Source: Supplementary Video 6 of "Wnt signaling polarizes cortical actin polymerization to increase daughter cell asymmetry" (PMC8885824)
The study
The authors film Q.p neuroblasts dividing in living, anaesthetised first-stage (L1) larvae of the worm Caenorhabditis elegans, and test how the actin cytoskeleton and signals from outside the cell affect the size and fate of the two daughter cells.

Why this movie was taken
It follows one component of the Arp2/3 complex, which nucleates actin filaments, in a QR.p cell (the Q.p neuroblast on the right side of the animal). The worm is a GFP knock-in, with no mutation or treatment stated for this movie. Green is ARX-2::GFP (worm ARP2). Magenta is mCherry on the plasma membrane and on histone (chromosomes), as described for the matching figures. Single panel; labels mark QR.p and the neighbouring cell QR.a. Spinning-disk confocal, 100x objective, one frame every 30 s; the printed clock runs from 0.0 to 27.0 min. No scale bar is visible in the first and last frames, and the body-axis direction is not printed there.

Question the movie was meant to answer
Where is ARX-2 in the QR.p cell before, during and after division, and does its distribution change over time?

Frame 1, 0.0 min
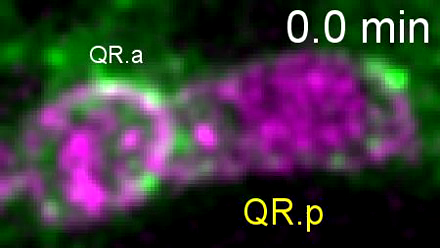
QR.p is a migratory neuroblast beside its sister, QR.a. From known lineage work, QR.p divides unequally: the larger anterior daughter, QR.pa, divides again to make two neurons, and the smaller posterior one, QR.pp, undergoes apoptosis (PMC11125515). Size and fate are therefore linked, and the cortex helps set size. Myosin II contracts the cortex, while Arp2/3, activated by WAVE- or WASP-type factors, nucleates branched actin that can push the membrane outward. ARX-2::GFP reports where Arp2/3 sits, and the movie asks whether one side of QR.p gains more of it as the cell divides.

QR.p has not yet entered overt mitosis: histone fills a large, mottled nucleus, with no condensed plate, and the cell is still elongated rather than rounded. QR.a is round, and its chromatin forms a compact bar. That could be a metaphase plate, but a nucleus just reforming after division, or one cut obliquely, would look similar, so its stage is open.

ARX-2 is patchy in QR.p, with a strong focus at the end away from QR.a and weaker spots near the contact between the sisters. Because the knock-in also labels surrounding tissue, some edge signal may belong to neighbours. These patches could be remnants of migratory protrusions, so they do not yet establish a division-related polarity.

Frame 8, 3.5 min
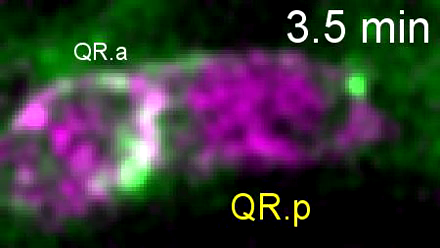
QR.a, not QR.p, is concentrating Arp2/3 where the sisters meet. ARX-2 begins as separate spots at the edges of the contact, becomes a broad patch by 1.5 min, and by 2.5-3.0 min fills much of QR.a's cortex there. At 3.0 min it lies mainly inside QR.a's membrane, so it probably belongs to QR.a. Arp2/3 is presumably being recruited there to build branched actin, perhaps for a protrusion or for adhesion between the sisters; signalling across the contact is another possibility.

QR.a's chromatin is bar-like at first, then loosens and is spread through a larger area by 3.5 min, with no separated sets in view. A nucleus decondensing after a division would do this, but a focus shift could look similar, so the movie does not show QR.a dividing.

QR.p remains in interphase, with a large mottled nucleus. Its far-end ARX-2 focus is bright until 1.0 min, fades to a weak streak or spot at 1.5-2.5 min, and is bright again at 3.0-3.5 min. This turnover at one site favours a local, perhaps protrusive patch over division polarity.

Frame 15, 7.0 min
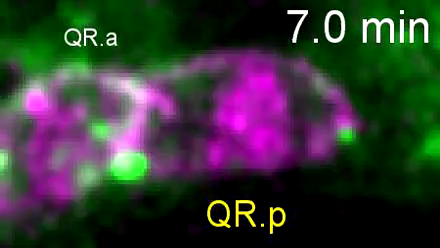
QR.p is entering mitosis. Its chromatin is still a large mottled mass at 4.5 min, starts to draw together at about 5.0-6.0 min, and by 6.5-7.0 min forms a dense, irregular band across the cell's long axis. Cleared cytoplasm lies on both sides, where the spindle poles probably sit. This fits late prometaphase or early metaphase, with a spindle along the QR.a-to-far-end axis. The tapered far end also becomes blunter, perhaps as the cortex stiffens for division.

ARX-2 is not yet clearly polarised in QR.p. Its far-end focus spreads into a faint cortical streak, fades, and a small spot reappears at the tip at 7.0 min, as expected of short-lived actin patches. At the sister contact, ARX-2 retracts from a broad band to a compact focus at one edge. At 6.0 min it lies on QR.a's side, but by 7.0 min its owner is unclear.

QR.a's chromatin looks bar-like again at 4.0 min but broad and mottled by 5.0 min, so part of its changing shape probably reflects the plane of section.

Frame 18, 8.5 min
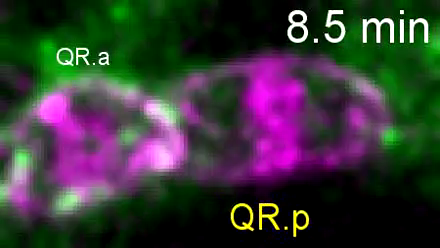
QR.p is aligning its chromosomes for division. At 7.5-8.0 min its chromatin is still broad and irregular, but by 8.5 min it forms a narrower band across the long axis, consistent with a nearly complete metaphase plate. Spindle microtubules are presumably pulling the chromosomes into line; no separated sets are visible, so anaphase has not begun.

Arp2/3 is still not stably polarised in QR.p. ARX-2 appears on the shoulder beside QR.a at 7.5 min, weakens by 8.0 min, and is gone by 8.5 min. The large focus at the contact also disappears between 8.0 and 8.5 min, leaving a short strip mainly along QR.a's border. Such rapid turnover suggests transient actin assembly, though a focus shift could contribute. The far-tip spot vanishes and returns at the cell's outer margin, so it may belong to a neighbour.

QR.a now has ARX-2 patches away from the contact too, arguing against a fixed one-sided domain. Its chromatin is diffuse and mottled, more like an interphase nucleus than a condensed plate.

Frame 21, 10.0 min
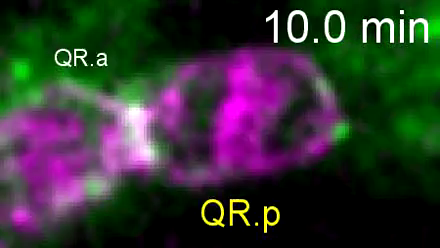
QR.p appears to be holding in metaphase. Its chromatin remains one band across the long axis through 10.0 min, with cleared cytoplasm on both sides. The QR.a-facing edge sharpens while the other stays diffuse, perhaps because the plate is tilted or chromosomes are still settling. The plate lies near mid-cell, so the spindle has not visibly shifted toward the far end. By 10.0 min QR.p is shorter and somewhat rounder, probably reflecting mitotic cortical tension.

Arp2/3 still has no lasting polarity in QR.p. ARX-2 spots brighten on the far shoulder at 9.0-9.5 min and beside QR.a at 9.5 min, then weaken. At the contact, ARX-2 goes from two edge foci to a crescent along QR.a's side, then a compact strip as QR.a narrows there; probably QR.a's own actin assembly, perhaps at a protrusion or adhesion.

QR.a's chromatin is a broad, mottled, interphase-like nucleus, so while QR.p waits in metaphase its sister is not in mitosis.

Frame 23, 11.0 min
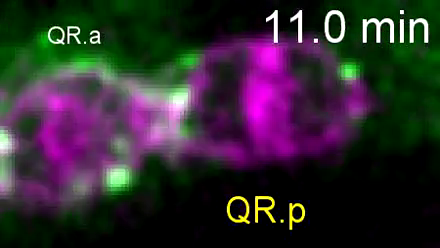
QR.p is still in metaphase, with its chromosomes settling into better alignment. The chromatin looks broad and uneven at 10.5 min, but by 11.0 min it forms a straighter band spanning the cell, with cleared cytoplasm on both sides. No separated sets are visible, so sister chromatids are probably still held together while the last spindle attachments are made. The plate stays near mid-cell, so any spindle displacement that could make the daughters unequal is not yet evident.

Arp2/3 remains in small, short-lived patches around QR.p. Faint ARX-2 spots at the far end at 10.5 min give way to one brighter spot on that shoulder at 11.0 min, at or just outside the membrane, so a neighbour could own it. At the contact, two strong foci within QR.a's narrow extension reduce to one main focus beside QR.p, suggesting remodelling of a protrusion or adhesion. QR.a's patches on its other sides again argue against contact-only recruitment.

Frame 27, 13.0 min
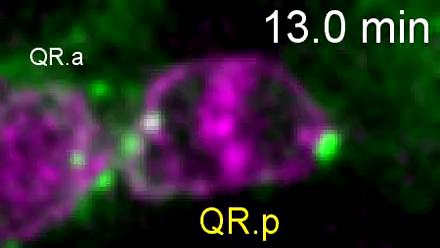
QR.p is still in metaphase, now at least 4.5 min after its plate formed. Its chromosomes pack into a thin, straight band at 11.5 min, then look broader and clumpier by 12.5-13.0 min. That could be plate tilt, a focus change or the start of chromatid separation, but no two sets have parted, so the spindle checkpoint may not yet be satisfied. The plate remains near mid-cell.

Arp2/3 still moves between short-lived sites in QR.p: ARX-2 forms a streak on the far shoulder at 11.5 min, then a lower spot at 12.5 min, and a bright focus at the drawn-out tip at 13.0 min. That focus overlaps or lies just outside the membrane, so its owner is uncertain.

QR.a withdraws from its sister. Its ARX-2-rich extension is broad until 12.0 min, then shrinks to a few small foci as a gap opens, while a large patch beside its lower edge also dwindles. Loss of branched actin probably accompanies retraction of a protrusion. A weaker focus remains on QR.p's own facing membrane, so some contact signal does belong to QR.p.

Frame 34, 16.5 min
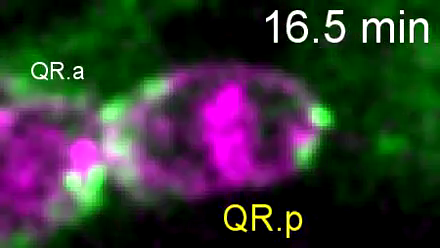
QR.p is still in metaphase, about 8 min after its plate formed. Its chromatin packs into a denser single band by 15.0-16.5 min, near mid-cell, so the clumping at 13.0 min was not chromatid separation. The checkpoint has probably not yet released anaphase, and no spindle shift is visible.

Arp2/3 surges where the sisters meet. ARX-2 bridges the gap at 13.5 min, fills it at 14.0 min, and by 15.0 min also lines QR.p's adjoining shoulder; it then weakens and splits into patches by 16.5 min. The sisters touch again during this burst, so QR.a's withdrawal was temporary, and branched actin may be driving a protrusion that restores contact. Which sister assembles most of it is unresolved.

At QR.p's far end, ARX-2 changes from one focus to a weak streak, then two lasting cortical patches from 15.5 min. Arp2/3 therefore occupies both ends, without clear one-sided enrichment.

QR.a also gathers a compact mCherry body beside the contact, perhaps folded or internalised membrane.

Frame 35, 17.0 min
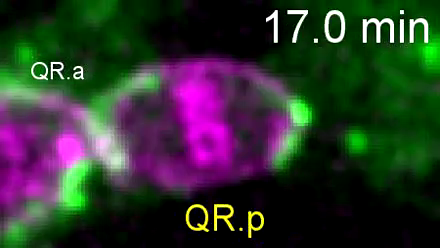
QR.p is still in metaphase. Its chromatin remains one band of about the same width near mid-cell, with a small dark centre opening in the half away from the upper shoulder. A tilted plate could produce this, since chromosomes often form a ring around the spindle. Sister chromatids starting to part would also open a gap, but no two sets span the cell.

Arp2/3 now occupies more continuous cortex at both ends of QR.p. At the far end, the lower ARX-2 patch lengthens into a streak reaching almost to the bright tip focus, forming a partial cap along the membrane. Toward QR.a, the shoulder spots also join into a streak. The two ends are now close to equal in ARX-2 brightness, so branched actin is probably spreading along the cortex without one-sided enrichment; one 30 s step cannot show whether this lasts.

In QR.a, two foci beside the mCherry body become one curved patch, so its own ARX-2 also keeps remodelling.

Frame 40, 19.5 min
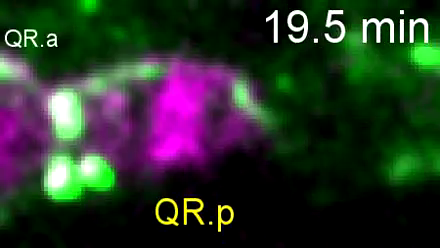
QR.p is still in metaphase, about 11 min after its plate formed. The dark opening in its chromatin closes by 17.5 min and a single band remains near mid-cell through 19.5 min, so no chromatids have parted.

Arp2/3 is now more prominent toward QR.a. At 17.5 min ARX-2 caps the far end and lines the contact about equally. By 18.0 min the far cap shrinks to weak spots, while a dense patch fills the contact and QR.p's adjoining shoulder gains a thick streak lasting through 19.0 min. This is a strong lean toward QR.a, but it is brief: a far focus is back at 19.0 min, and by 19.5 min the shoulder has thinned and a short far-end streak has formed.

The contact patch overlaps membrane mCherry, perhaps where both sisters' membranes press or fold together; its ownership is unresolved. Two rounded ARX-2 bodies appear below the contact at 18.0 min and carry cores of mCherry, strongest at 19.5 min, so they may be membrane fragments of the Q lineage, though a bright granule in neighbouring tissue is not excluded. By 19.5 min QR.p's outline is smaller and blurred, so the plane has probably moved off the cell's middle and some of these changes may come from that.

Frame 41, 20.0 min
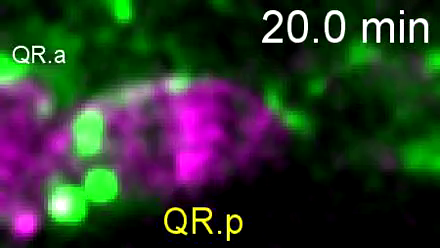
QR.p is still in metaphase, about 11.5 min after its plate formed. Its chromatin stays a single band near mid-cell, sharp on the side facing QR.a and ragged on the other. The ragged side could be a tilted plate or chromatids beginning to loosen, but no second set has moved away, so anaphase is not established.

Outside the contact, Arp2/3 falls on both sides of QR.p. ARX-2 on the shoulder toward QR.a thins to a faint streak, with one spot left on the cortex over the plate, and the short far-end streak breaks into two spots at or just outside the membrane, which a neighbour could own. Branched actin in QR.p is therefore probably turning over rather than holding a stable domain. QR.p's outline is still blurred and small, as in a plane away from its middle, which could also hide cortical signal.

The contact patch keeps its ARX-2 but loses much of its overlapping membrane mCherry; the pressed or folded membranes may have relaxed, or the focal plane shifted. Both ARX-2 bodies below the contact persist, so they are steadier than the cortical patches.

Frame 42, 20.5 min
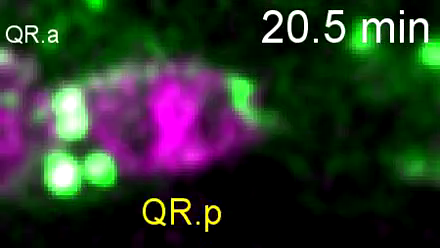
QR.p is still in metaphase, about 12 min after its plate formed. Its chromatin packs into a denser band near mid-cell, with clearer cytoplasm on both sides where the spindle probably lies. The ragged side seen at 20.0 min was therefore probably not chromatid separation.

Arp2/3 builds up again at QR.p's far end. The two weak ARX-2 spots there are replaced within 30 s by a thick patch on the far shoulder, tapering toward the tip. It follows the cell outline but lies along its outer edge, so a neighbour could still contribute. The shoulder toward QR.a keeps only a faint streak, so the balance outside the contact now favours the far end; fast local actin assembly explains this better than a fixed polarity, though the cell is still seen in a plane away from its middle.

The contact patch regains its mCherry overlap, and mCherry is stronger in the bodies below it too. They may be Q-lineage membrane folds or fragments.

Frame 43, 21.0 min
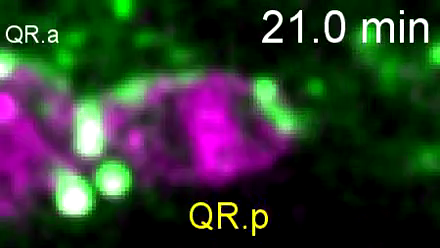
QR.p is still in metaphase, about 12.5 min after its plate formed, and its chromosomes lie somewhat nearer the far end than before, at a little under 60% of the way from the sister contact to the tip. The plate keeps its distance from the far tip while a longer stretch of cytoplasm opens toward QR.a, so this looks more like the QR.a-facing half coming into view or lengthening than the plate travelling through the cell. The outline is still blurred, as in a plane away from the cell's middle, so one frame like this is weak evidence for spindle displacement. The band is broader, but no two sets have separated. A small mCherry spot in the QR.a-side cytoplasm resembles the spots QR.p carried before mitosis, so it is more likely a membrane vesicle than a stray chromosome.

Arp2/3 builds up on both sides: the far ARX-2 patch lengthens into a streak toward the tip, while the shoulder toward QR.a regains a thick patch. The far-end advantage at 20.5 min was therefore brief.

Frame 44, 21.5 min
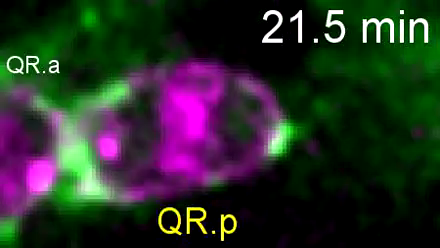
QR.p is still in metaphase, about 13 min after its plate formed. The chromatin band lies a little past midway from the sister contact to the far tip, so the larger offset at 21.0 min did not last and should not be read as a sign of unequal division. The band is broad and uneven, with a fainter loop bulging toward the far end, but no two sets have parted. QR.p looks larger and rounder, with a sharp, continuous membrane; the plane has most likely returned to the cell's middle, so the change need not be cortical rounding.

Arp2/3 again covers more cortex toward QR.a. ARX-2 runs along the adjoining shoulder and spreads from the compact contact block down to QR.p's lower corner, while the far streak shrinks to one tip focus. The two rounded bodies are no longer distinct, as expected if the plane moved, and QR.a may own part of the contact signal.

The mCherry spot in QR.p brightens close to the facing membrane, without clear ARX-2; a vesicle is likely, though a stray chromosome cannot be excluded.

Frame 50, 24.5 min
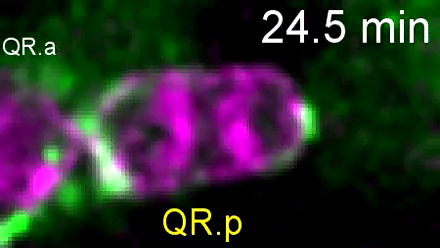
QR.p has entered anaphase, about 15 min after its plate formed. Its chromatin is one band through 22.5 min, loosens and begins to fork at 23.0-23.5 min, resolves into two touching bands at 24.0 min, and forms two separate sets by 24.5 min as the cell lengthens. Separase has presumably cut the cohesin holding sister chromatids, letting the spindle pull them apart. The pair of sets sits off-centre: at 24.5 min the QR.a-side set lies about 1.4 times as far from its end of the cell as the far set does from the tip. The spindle may therefore be shifted modestly toward the far end, although QR.p tapers toward QR.a, which exaggerates the difference. There is no clear furrow.

Arp2/3 surges at the far tip before chromatids part: ARX-2 forms a large mass at and beyond the membrane at 22.0-23.0 min, then collapses by 23.5 min. Its outer part has little mCherry, so a neighbour may own it. A lower far-shoulder streak and small tip focus follow.

Toward QR.a, ARX-2 persists along QR.p's shoulder and facing membrane, brightest at the lower corner. If QR.a is anterior, this is the future QR.pa side, where branched actin could aid expansion, but the far end is not free of ARX-2.

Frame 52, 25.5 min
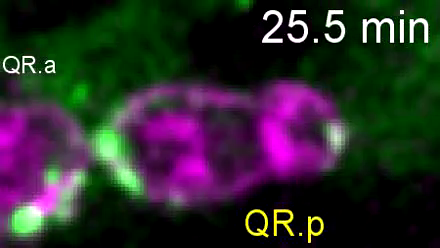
QR.p is now dividing unequally. The cell lengthens as anaphase carries the chromosome sets farther apart, and by 25.5 min the cortex has narrowed beside the far set, marking off a small rounded lobe from a larger one facing QR.a. This is probably the early cleavage furrow, which is still open. It lies nearer the far set than the midpoint between the sets. The sets themselves are off-centre too: the QR.a-side set is about 1.6 times as far from its end as the far set is from the tip. A displaced spindle and uneven behaviour of the cortex could therefore both contribute to the size difference; earlier work describes Q.p division as spindle-dependent (PMC11125515).

Arp2/3 shows its clearest polarity yet. At 25.0 min ARX-2 lines almost the whole QR.a-facing cortex as a crescent, while the far end keeps only a small tip focus. Branched actin may push this cortex outward or soften it, helping the presumptive QR.pa expand. By 25.5 min the shoulder has lost most of its ARX-2, leaving a facing strip. A gap now separates much of that strip from QR.a's membrane, so most of it probably belongs to QR.p.

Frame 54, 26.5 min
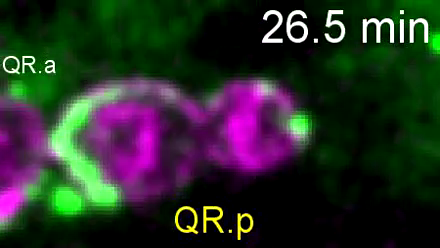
QR.p is completing cytokinesis into two unequal daughters. The furrow tightens through 26.0 min, and by 26.5 min only a narrow neck joins a large, rounded lobe facing QR.a to a clearly smaller far lobe with about half its area in this section, each holding one chromosome set. Myosin II probably powers this constriction; whether the neck is sealed cannot be seen. The chromatin in the large daughter spreads into a mottled ring, perhaps decondensing as its nucleus reforms, while the small daughter's stays denser.

Arp2/3 polarity is sustained, and its domain widens, as the furrow closes. ARX-2 covers the shoulder again at 26.0 min, so its loss at 25.5 min was brief or a focus effect. A continuous crescent then runs from shoulder to lower corner, following the large daughter's outline and meeting QR.a only at its apex, so it is mostly QR.p's own. Branched actin there probably helps this side expand, though timing alone cannot show cause. The small daughter keeps a tip focus and a fainter shoulder spot, so Arp2/3 is enriched, not exclusive, on the large side.

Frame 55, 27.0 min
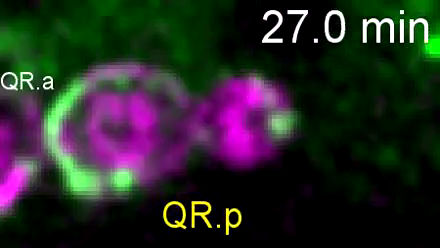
QR.p's two daughters keep their unequal sizes as the larger one rounds up. Its pointed QR.a-facing side becomes a smooth arc, while the small far lobe changes little; the large lobe has about 2.3 times its area in this section. The neck stays narrow, but whether it is sealed cannot be resolved. In the large daughter, chromatin forms a more even ring around a dark centre, as expected if a nucleus is reforming; the small daughter's remains denser and clumped.

Arp2/3 remains polarised in the large daughter: the ARX-2 crescent follows its new curvature, though thinner, and a separate focus appears on the lower cortex. The rounded body below the contact is no longer visible, so it may have moved, merged or left focus. The small daughter's tip focus dims.

Across the movie, ARX-2 therefore goes from transient patches at both ends, often stronger toward QR.a, to a QR.a-facing crescent that lasts through anaphase and cytokinesis. This fits branched actin helping the presumptive QR.pa expand. The authors' movie of worms lacking WAVE (wve-1), an Arp2/3 activator, shows near-equal daughters, which supports a causal role that this movie alone cannot test.

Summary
QR.p divides unequally. Arp2/3, which nucleates branched actin, probably helps shape its cortex, while the spindle separates the chromosomes and a myosin-driven furrow presumably splits the cell. At 0.0 min QR.p is elongated, with a large interphase-like nucleus and a strong ARX-2 focus at the end away from QR.a; that focus fades and returns by 3.0 min. Chromatin condenses from about 5 min and forms a plate by 8.5 min, which stays near mid-cell for about 15 min. Through this metaphase, ARX-2 turns over in patches at both ends, with strong bursts at the contact with QR.a. It is about equal at the two ends at 17.0-17.5 min and leans toward QR.a at 18.0-18.5 min; the swings at 19.5-21.0 min are less certain because the plane leaves the cell's middle. Chromatids part at about 23.5-24.5 min. At 25.0 min ARX-2 lines the QR.a-facing cortex, and at 25.5 min the furrow appears nearer the far chromosome set. By 26.5-27.0 min a narrow neck joins a large lobe, with an ARX-2 crescent and a reforming nucleus, to a small lobe with dense chromatin and about half the area in section.

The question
The movie answers this partly: the change over time is clear, but ownership and cause are not. Before division, ARX-2 sits in foci at both ends of QR.p (0.0, 10.0 min). During metaphase it stays patchy and changeable; the QR.a-facing side is usually brighter, but that includes contact signal that may be QR.a's. During anaphase and cytokinesis it becomes a crescent there (25.0, 26.0-26.5 min), with a gap from QR.a that assigns most of it to QR.p, and at 27.0 min it still lines the large daughter, with a weaker focus at the small daughter's tip. This is probably the anterior, QR.pa side, but no axis is printed. One cell shows neither reproducibility nor function. The authors' wve-1 knockout movie, in which the daughters are near-equal, supports a role for Arp2/3 activation.

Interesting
First, the plate sits near mid-cell in metaphase, yet by 24.5-25.5 min the QR.a-side chromosomes are about 1.4-1.6 times as far from their end as the far set is from the tip, and the furrow lies closer still to the far set. Size asymmetry may therefore combine a modest anaphase spindle shift with uneven cortical expansion. In QL.p, too, the two halves are nearly equal at metaphase (ratio 1.15) but the daughters are not (3.33; PMC12322191), and Q.p has been called spindle-dependent (PMC11125515). I am moderately confident about the offset, less about its cause, since QR.p's taper toward QR.a exaggerates it. Tracking spindle poles and cell outline in three dimensions, with acute Arp2/3 loss, would separate the two.

Second, metaphase lasts about 15 min. The spindle checkpoint may be waiting on poor attachments, or anaesthesia and light may slow mitosis. The duration is fairly certain, the cause is not. Varying light dose and anaesthetic, and removing the checkpoint protein MDF-1/MAD1, would separate these.

Third, ARX-2 repeatedly surges at the sister contact, including when contact returns at 13.5-15.0 min, and the later crescent faces the same side. Contact with QR.a might bias Arp2/3 recruitment, but this is speculative, since shared body-axis cues such as Wnt would look similar. Ablating QR.a, or labelling ARX-2 only in QR.p, would test it.

